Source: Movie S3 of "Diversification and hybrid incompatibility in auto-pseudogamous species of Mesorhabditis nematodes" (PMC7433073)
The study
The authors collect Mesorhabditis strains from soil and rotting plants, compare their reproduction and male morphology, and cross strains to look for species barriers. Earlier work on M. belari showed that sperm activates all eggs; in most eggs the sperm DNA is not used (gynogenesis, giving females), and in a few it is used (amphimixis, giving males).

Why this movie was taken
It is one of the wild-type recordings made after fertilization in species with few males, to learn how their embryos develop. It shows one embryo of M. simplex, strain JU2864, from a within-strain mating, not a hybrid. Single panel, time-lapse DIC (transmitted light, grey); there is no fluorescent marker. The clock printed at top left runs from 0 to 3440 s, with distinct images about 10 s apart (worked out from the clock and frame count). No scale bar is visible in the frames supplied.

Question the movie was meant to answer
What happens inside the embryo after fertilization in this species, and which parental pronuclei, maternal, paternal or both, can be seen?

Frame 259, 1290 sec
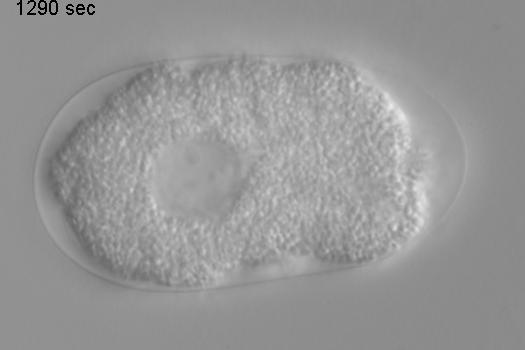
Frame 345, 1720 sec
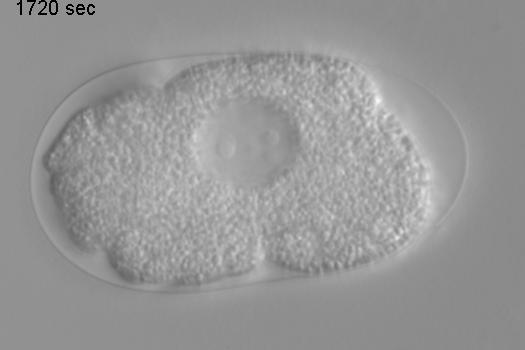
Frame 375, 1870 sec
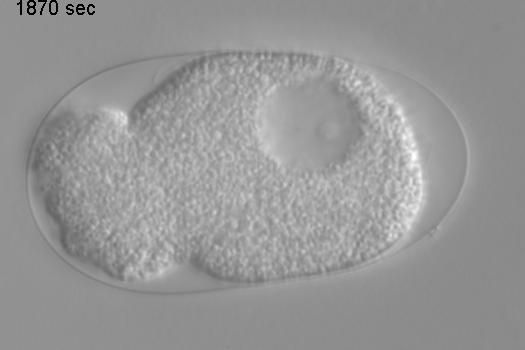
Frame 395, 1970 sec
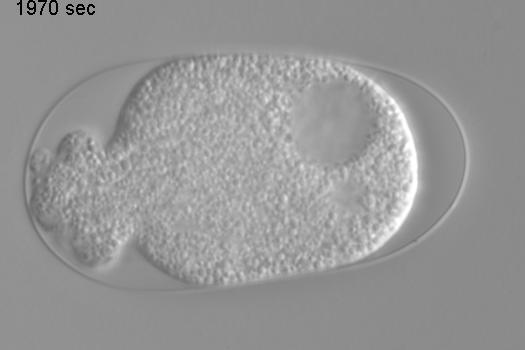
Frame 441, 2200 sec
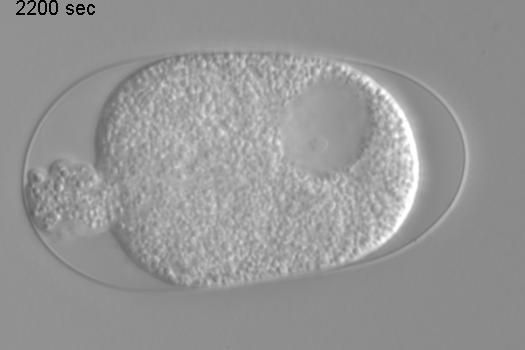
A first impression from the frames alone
A faint granule-poor patch lies, long before any aster is resolved, almost where the aster later appears. A diffuse, borderless smoother patch recurs in the posterior half at about 1080-1290 s. It lies close to where granules line up radially at 1960 s and a clear patch opens at 1970 s; that patch sits against the pronucleus by about 2060 s. The notes treat the early patch as a passing out-of-focus structure and do not link it to the aster. If they are one structure, a sperm-derived centrosome, possibly with condensed sperm chromatin, waits in the posterior cytoplasm for over 10 minutes with no visible paternal pronucleus, and may help set polarity. The positions are seen; the identity and continuity are inferred, and the patch is not followed between 1290 and 1960 s.

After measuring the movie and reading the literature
Smooth patch behind egg nucleus precedes visible aster
In one worm egg that does not use its sperm's DNA, a faint smooth patch drifts through the rear half for about four to six minutes and is lost; some eleven minutes later a star-shaped aster comes into focus nearby, but nothing ties the two together.

In a gynogenetic egg the sperm gives no usable DNA but is expected to supply the centrosomes. The first reader proposed that a faint smooth patch in the posterior cytoplasm marks that centrosome long before its aster can be seen. The two tests available here both came out against the link: the patch cannot be followed to the aster, and granules around it are not radially arranged (14 frames, mean percentile 41). The decisive labels were not available. All that follows is one embryo.

A patch exists. A texture detector picks the posterior in 26 of 30 frames at 1030-1320 s, against 36% of area. Linked detections form chains of 16 and 12, against a shuffled 95% limit of 7.5. But other movies also hold chains above their limits, and a simpler measure finds the posterior smoother than the anterior only at 1200-1290 s. The firm part is a patch near (341,162) at 1100-1190 s that drifts to (366,193) and then (383,211), near the posterior cortex. It is then lost for 640 s, while the cell reshapes and the pronucleus travels about 130 px in x.

The aster is real. Granules align radially about (346,195) at 1960 and 1980 s. But its sudden opening is a change of focal plane: eggshell sharpness rises almost threefold between 1950 and 1970 s, and the pronucleus interior and cell rim change in the same frames. Alignment is already at the 78th-91st percentile at 1930-1950 s, so the aster may have been present earlier, out of plane. The movie dates neither its birth nor any waiting period.

The 20-40 px separation is a weak match; its chance probability was not computed. Smooth patches near the posterior pole also appear earlier, and a deep cleft forms there at 860-890 s, so cortical ruffling, partly out of plane, is my preferred source (inference). Against that, the patch is weaker when the visible notch is larger.

The paper reports no paternal pronucleus, condensed sperm DNA set aside and large asters later; its fixed gynogenetic embryo has both asters on the maternal pronucleus and sperm DNA elsewhere. In C. elegans, sperm centrioles mark the future posterior before polarization. No second early gynogenetic M. simplex embryo is supplied. The deciding test is Z-stacks with centriole, tubulin and DNA labels from pronuclear growth onward. As it stands this is a weak lead: a patch of unknown identity, and an expected aster revealed by refocusing.

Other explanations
1. Patch is the sperm-derived centrosome region, the same structure as the later aster: about 20%. For: posterior side, where S4's paternal pronucleus lies; coherent drift; 20-40 px from the later aster; paternal centrosomes are the source proposed in the paper. Against: 640 s gap while the cell reshapes and the pronucleus moves about 130 px in x; no radial order; last seen moving away from the aster's later site.
2. Sperm remnant with condensed DNA, separate from the aster: about 12%. For: condensed sperm DNA is set aside, away from both asters, in the fixed gynogenetic embryo (Fig. 2c). Against: that spot is compact; no DNA label here.
3. Focus or display artefact: about 10%. For: the plane shifts repeatedly, and the aster's appearance is itself timed by refocusing. Against: no correlation with eggshell sharpness.
A role in polarity is untested.

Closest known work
Nearest opened: PMC7433073 (source; passages, Fig. 2, Table S5, Fig. S4): same species, asters and condensed sperm DNA in fixed gynogenetic embryos. Left as new: only a live track of an unidentified early patch in one embryo.
PMC10456839 (passages opened): condensed, unused sperm DNA visible in fixed M. belari pseudogamous embryos around meiosis; no centrosome tracking in the passages read.
PMC6417861 (passages opened): in C. elegans, sperm-contributed centrioles usually lie opposite the polar bodies and mark the site of cortical weakening and polarization; same idea as the proposed role, in a species with a paternal pronucleus.
PMC11258339 (passages opened): maternally inherited centrioles in two parthenogenetic nematodes; a contrasting source.
PMC6584329 (abstract only): the sperm centrosome matures at the end of meiosis and specifies the posterior.

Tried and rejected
One long comparison script returned nothing and was rerun in parts. The shuffle null destroys ordinary cytoplasmic persistence, so it is too easy to beat; S1 and S6 beat it too. Radial alignment as evidence of an early aster: negative. In-plane folding and focus as sole causes: not supported. S6 as a no-aster control: rejected, pronuclear position differs. Continuous link to the aster: not found.

